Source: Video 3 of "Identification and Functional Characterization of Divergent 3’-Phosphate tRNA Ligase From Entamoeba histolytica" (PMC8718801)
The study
The authors examine two RtcB proteins, EhRtcB1 and EhRtcB2, of the human protozoan parasite Entamoeba histolytica. RtcB proteins in other organisms are RNA ligases that act in tRNA splicing, mRNA splicing or RNA repair. The study includes sequence comparison, RNA ligation assays, gene silencing and imaging of tagged proteins.

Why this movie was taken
To follow one of the two proteins in living amoebae. Unfixed trophozoites (strain HM-1:IMSS cl6) ectopically express EhRtcB2 fused at its amino terminus to GFP, kept under G418 selection. Green is the GFP fusion; blue is Hoechst, staining nuclear DNA; grey is differential interference contrast (DIC). It is a single merged panel of many cells, time-lapse on an LSM 780 confocal, 20 frames. The frame interval is not stated and no clock is printed. Scale bar 20 µm.

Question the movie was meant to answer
Where in the living trophozoite is the GFP-tagged protein found, relative to the Hoechst signal, and does this change over time?

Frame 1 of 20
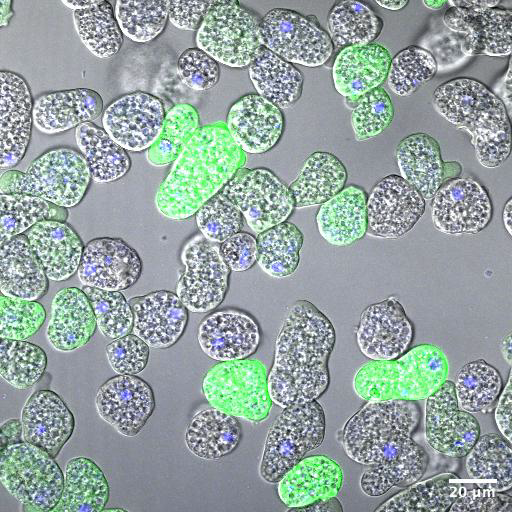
These are *Entamoeba histolytica* trophozoites, motile amoebae whose granular, vacuole-packed endoplasm is bounded by clear, granule-free ectoplasm. In amoebae generally, cortical contraction drives cytoplasm forward into blunt pseudopods. RtcB ligases elsewhere join RNA ends: in vertebrates the ligase complex seals tRNA exons in the nucleus and *XBP1* mRNA exons in the cytoplasm [PMC13586215]. Locating GFP-EhRtcB2 relative to Hoechst-stained DNA therefore asks which compartment this protein could serve, though location alone does not show ligase activity.

At the start, the amoebae are crowded and mostly intact, some rounded, others elongated or bearing lobes that suggest motility. Expression varies greatly: a few cells are filled with GFP, many are dim and others show none above background, probably because plasmid copy number differs even under G418. In expressing cells the fusion spreads through the cytoplasm, including clear, granule-free lobes, and many vacuoles appear as darker gaps, as expected of a largely soluble protein. Nuclei in focus already stand out as gaps in the GFP: in two touching, moderately bright amoebae the signal over the Hoechst-stained nucleus is only about half that of the cytoplasm around it, and the nucleus at one end of the bright hourglass-shaped amoeba is also clearly weaker. Some of the remaining signal could be cytoplasm above or below the nucleus. Fainter Hoechst-channel specks in the endoplasm probably reflect dye or autofluorescence in vacuoles. Cells without a visible nucleus probably have it outside the optical section.

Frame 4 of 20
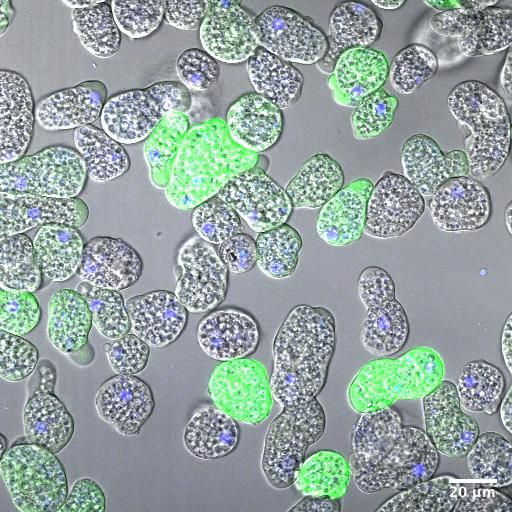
The amoebae are pushing out bleb-like pseudopods, and in expressing cells GFP-EhRtcB2 moves into them with the fluid cytosol. Several cells first produce a smooth, clear lobe; vacuole-laden endoplasm then follows. One cell above the bright hourglass-shaped amoeba, with no GFP above background, grows a clear bud that fills with vacuoles by the next frame and becomes a large second lobe joined by a narrow neck. In other work on *E. histolytica*, movement on glass uses blebs and pseudopods, with pressure gradients that help to fill the growing protrusions [PMC11302856]. Membrane probably bulges here where the cortex tears or detaches, so the newest lobes may initially be actin-poor.

The fusion already fills clear lobes before vacuoles arrive, supporting a mobile, cytosolic pool. Nuclei shift within the deforming cells, and one has come into focus in the brightest central amoeba. GFP stays weaker over well-focused Hoechst-stained nuclei than around them, and none gains it: the protein's distribution stays cytoplasmic while the cells change shape.

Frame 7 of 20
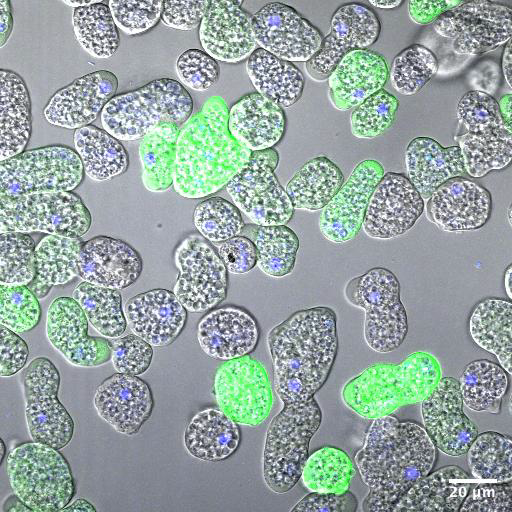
The amoebae are converting clear blebs into occupied cell body: cytosol enters first, then the vacuole-rich endoplasm streams in behind it. The brightest central amoeba pushes a smooth, GFP-filled lobe between its neighbours, and vacuoles then enter its base. A bright elongated cell nearby likewise fills its clear cap while its nucleus, now with a second Hoechst-stained spot beside it, stays at the rear.

In the GFP-negative two-lobed amoeba above the hourglass cell, the nucleus passes through the neck into the newer lobe, which swells and starts another clear bleb. Its contents are moving forward, so the constriction here looks like part of locomotion rather than division. Rear cortical contraction probably drives this flow, though myosin and pressure are not shown.

GFP-EhRtcB2 remains cytoplasmic throughout. In the small bright neighbour of the brightest cell, the nucleus keeps only a little over half the GFP signal of the cytoplasm around it. I see no nuclear accumulation as cells reshape, although saturation leaves the brightest cell uninformative.

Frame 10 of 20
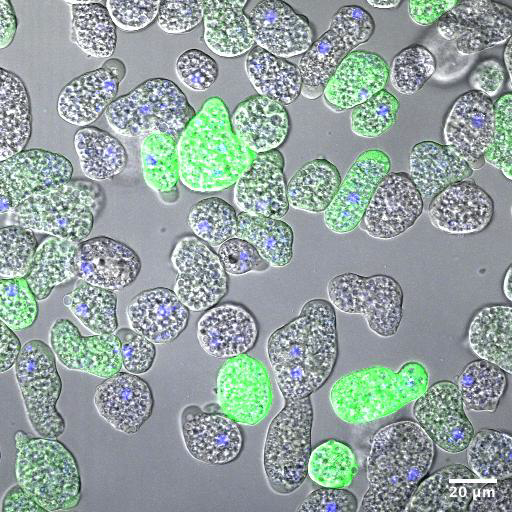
The amoebae are now turning as new blebs fill, and the cell contents follow the new front. In the GFP-negative two-lobed cell, the side bleb takes in vacuoles and the nucleus within one frame, then the cell bends and slowly draws in its old rear lobe. The nucleus fades, probably by leaving focus. The bright hourglass amoeba empties its nucleus-bearing lobe into the opposite end, which swells as the neck persists, and its nucleus is carried toward the neck: one connected cytoplasm redistributing, consistent with pressure-driven flow from a contracting rear.

The large amoeba between these cells and the saturated one beside it extends a clear bud while its two nuclei stay well behind. Its junction with the body attached to its rear is starting to narrow. Multinucleate trophozoites are common in culture, so two nuclei alone are not evidence of division.

In the bright elongated cell, the main nucleus has now advanced from the rear to mid-cell, leaving a smaller Hoechst-stained spot behind it. GFP over that nucleus is only about half that of the surrounding cytoplasm, so GFP-EhRtcB2 still behaves as a cytoplasmic protein, even as nuclei move with the flow.

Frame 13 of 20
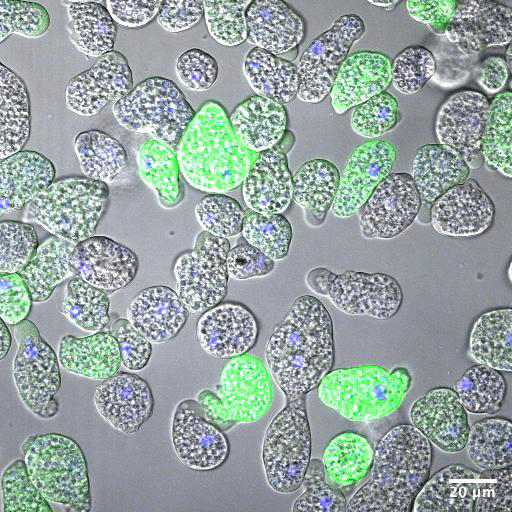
The amoebae are coupling rear retraction to advance at the front, and the bright hourglass cell carries its nucleus out of the retracting end. The lobe that has held this nucleus since the start shrinks to a small knob, resembling the uroid (contracted rear) of other amoebae, while the nucleus moves through the neck into the main body. GFP over the nucleus is no more than about 60% of that in the saturated cytoplasm around it, much as at the start, so the move brings no change in GFP-EhRtcB2. Overlap with out-of-focus cytoplasm prevents measuring full exclusion.

The GFP-negative two-lobed cell absorbs its old rear lobe and then blebs at the opposite end, as expected if rear contraction drives flow.

The binucleate amoeba's junction with the body behind it draws out into a bridge about 7 µm wide, and the nucleus of that second body, sharp at frame 1 and then blurred, returns to focus. A few vacuoles still occupy the bridge. In *E. histolytica*, cytokinesis can proceed by two halves pulling apart and severing a cytoplasmic bridge [PMC2659751], and that could be happening here. Two amoebae already attached at the start are at least as likely, since each body had its own nucleus and a partial boundary lay between them. No separation is seen.

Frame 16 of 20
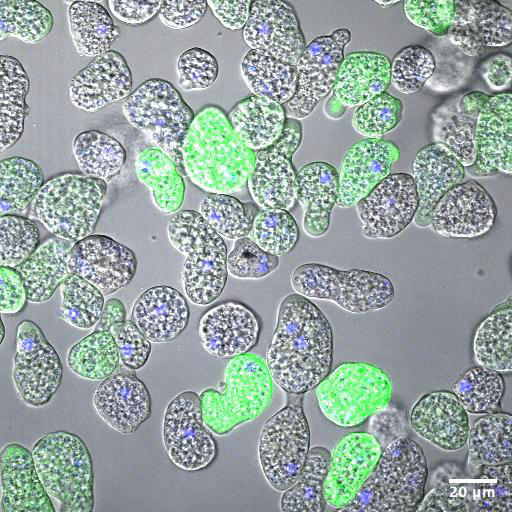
The amoebae keep moving in bursts: a clear bleb can wait, then fill abruptly. The GFP-negative, formerly two-lobed cell holds a mostly clear bud, with only a few vacuoles in it, at its new front until the endoplasm and Hoechst-stained material, probably its nucleus, pour in within one frame. Cortex probably reassembles around the waiting bleb before pressure breaks through the boundary holding back the endoplasm, though neither is labelled.

The bright hourglass amoeba resorbs its rear knob, blebs briefly at the opposite end, then rounds up; its nucleus crosses the cell and leaves focus. In the saturated, curved amoeba beside the binucleate cell, the side lobe broadens and a nucleus emerges as a gap in strong GFP. This adds another bright cell with weaker nuclear GFP-EhRtcB2, with no shift over time.

The binucleate amoeba's bridge has lost its vacuoles and thinned to about 6 µm, separating a two-nucleus body from a one-nucleus body. Progressive thinning of a clear bridge fits late cytokinesis, but two attached cells pulling apart would look the same, and the bridge remains unbroken.

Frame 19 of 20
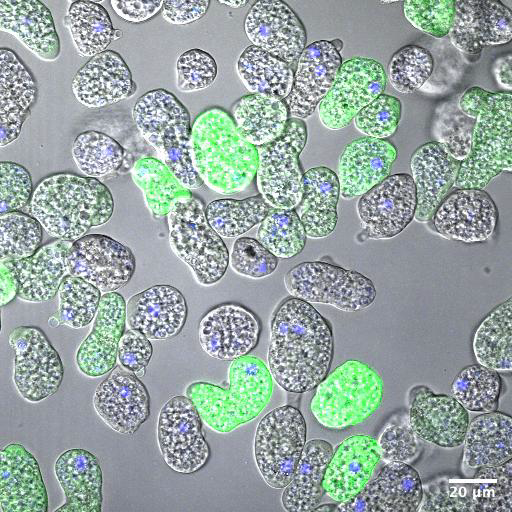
The amoebae are consolidating their blebs into cell body. The strongly expressing cell in the upper group held a small clear bud, which takes in vacuoles within one frame; the lobe then widens until the whole cell is elongated along that axis. Meanwhile, the weakly expressing cell beside the brightest central amoeba pushes a lobe between it and a small bright neighbour, and its nucleus follows, showing that these deformable cells can thread through tight gaps. The small neighbour then puts out a new clear bud already full of GFP, before vacuoles enter, again as expected for mobile cytosolic protein.

In the bright cell below the rounded former hourglass, a nucleus comes into focus with about half the GFP signal of the surrounding cytoplasm. This further bright example supports predominantly cytoplasmic GFP-EhRtcB2, with no relocation; some nuclear protein remains possible.

The two-nucleus and one-nucleus bodies have rounded, and the faint, vacuole-free connection between them has thinned to about 5 µm. Each body now shows a smooth, closed outline where the bridge meets it. That fits slow cytokinesis or two attached cells drawing apart, but I cannot see abscission.

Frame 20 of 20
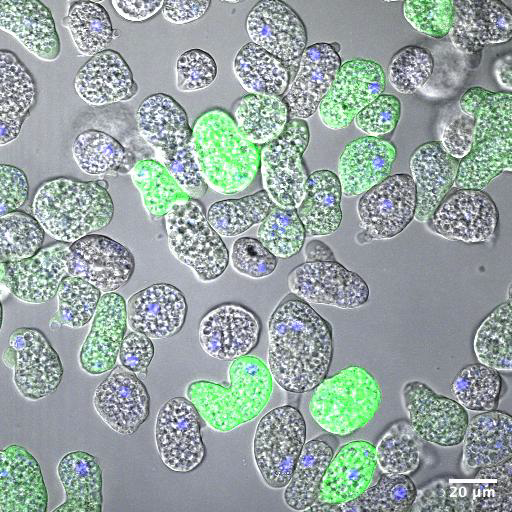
The amoebae are still moving by bleb and fill at the end of the movie, and GFP-EhRtcB2 stays cytoplasmic. The GFP-negative, formerly two-lobed amoeba, now elongated beside the two-nucleus body, turns a small side bump into a broad bud that already holds a few vacuoles, while most endoplasm remains behind the cell's old outline: it is starting a new front to one side. A weakly expressing cell near the former hourglass fills its waiting clear bud and tapers toward it. Another weakly expressing cell bulges a clear bud next to the lobe that holds its nucleus; the bud carries faint GFP but few vacuoles, so cytosol again arrives first.

Nuclei in the curved bright cell and the bright cell below the former hourglass still stand out against stronger cytoplasmic GFP, as do those of the moderately bright pair and the elongated cell, still at about half the cytoplasmic level. A fusion of roughly 80 kDa would probably enter nuclei poorly by diffusion. Cytoplasmic RNA ligation is therefore possible, but this tagged, ectopic protein shows neither activity nor complete nuclear absence.

The two-nucleus body widens a clear cap away from the bridge, possibly pulling on it, yet the thinning connection persists: separation remains unresolved.

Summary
*Entamoeba histolytica* trophozoites move here by bleb and fill: clear cytosol enters a bulge first, then vacuole-packed endoplasm and often the nucleus follow as the old rear shrinks. Rear actomyosin contraction probably supplies the pressure, but it is not labelled. The interval is unstated, so times are frame numbers.

At frame 1 the amoebae express GFP-EhRtcB2 very unevenly. By frame 7 contents have streamed into new lobes, and the GFP-negative two-lobed cell has moved its nucleus through a narrow neck. By frame 13 that cell has absorbed its old rear and blebbed at the opposite end, while the bright hourglass amoeba has reduced one lobe to a knob and carried its nucleus out of it into the main body. By frame 16 several waiting buds have filled and the hourglass cell has rounded up. Blebbing continues at frame 20.

GFP-EhRtcB2 travels with the cytosol throughout. The two-nucleus and one-nucleus bodies are joined by a bridge that thins from about 8 µm at frame 11 to between 4 and 5 µm at the end, loses its vacuoles by frame 16, and is never seen to break.

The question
GFP-EhRtcB2 is predominantly cytoplasmic, spread through cytosol and clear blebs with dark gaps at many vacuoles. It shows no visible nuclear accumulation or lasting relocation. The movie answers this clearly for the overall distribution, less so for complete nuclear exclusion. The best evidence is in cells bright enough to read but mostly unsaturated: GFP over the nuclei of the moderately bright touching pair (frames 1 to 20) and of the elongated cell (frames 10 to 20) stays at roughly 40 to 65% of the surrounding cytoplasm. The saturated cells agree: the hourglass nucleus (clearest at frames 1 and 13), the curved cell (frames 16 to 20) and the cell beneath the former hourglass (frames 18 to 20). The study's low-magnification GFP-EhRtcB1 movie is a useful contrast: there GFP concentrates in nuclei of several cells, up to about ten times its surroundings, so a nuclear pool of the other tagged protein is visible by the same approach. Out-of-focus cytoplasm and the merged display leave a small nuclear pool of GFP-EhRtcB2 possible. With no untagged-GFP control or native protein, and no known interval, neither normal localization nor rapid shuttling can be judged.

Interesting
1. Blebs can stall before filling. Several mostly clear buds at frame 13 are packed with vacuoles by frame 16, so a cortical barrier may hold back endoplasm until pressure breaches it. I am confident of the sequence, not the mechanism. Live actin and membrane markers, with myosin inhibition, would test it.

2. The linked bodies may be in slow cytokinesis. Against this, the one-nucleus body already has its nucleus and a partial boundary with its partner at frame 1, so attached neighbours drawing apart are about as likely. In other work, *E. histolytica* halves pull apart on a cytoplasmic bridge, and about a fifth of attempts fail and fuse again [PMC2659751], so longer imaging is needed either way. Photobleaching GFP in a more strongly expressing pair, with membrane labelling, would test cytoplasmic continuity; these two bodies carry almost no GFP.

3. Expression ranges from undetectable to saturating under one selection, yet both extremes change shape and bleb. Uneven plasmid copy number is likely but unproven. Sorting cells by GFP, measuring plasmid DNA and re-imaging descendants would test it, while tracking speed against GFP would reveal any cost to motility.

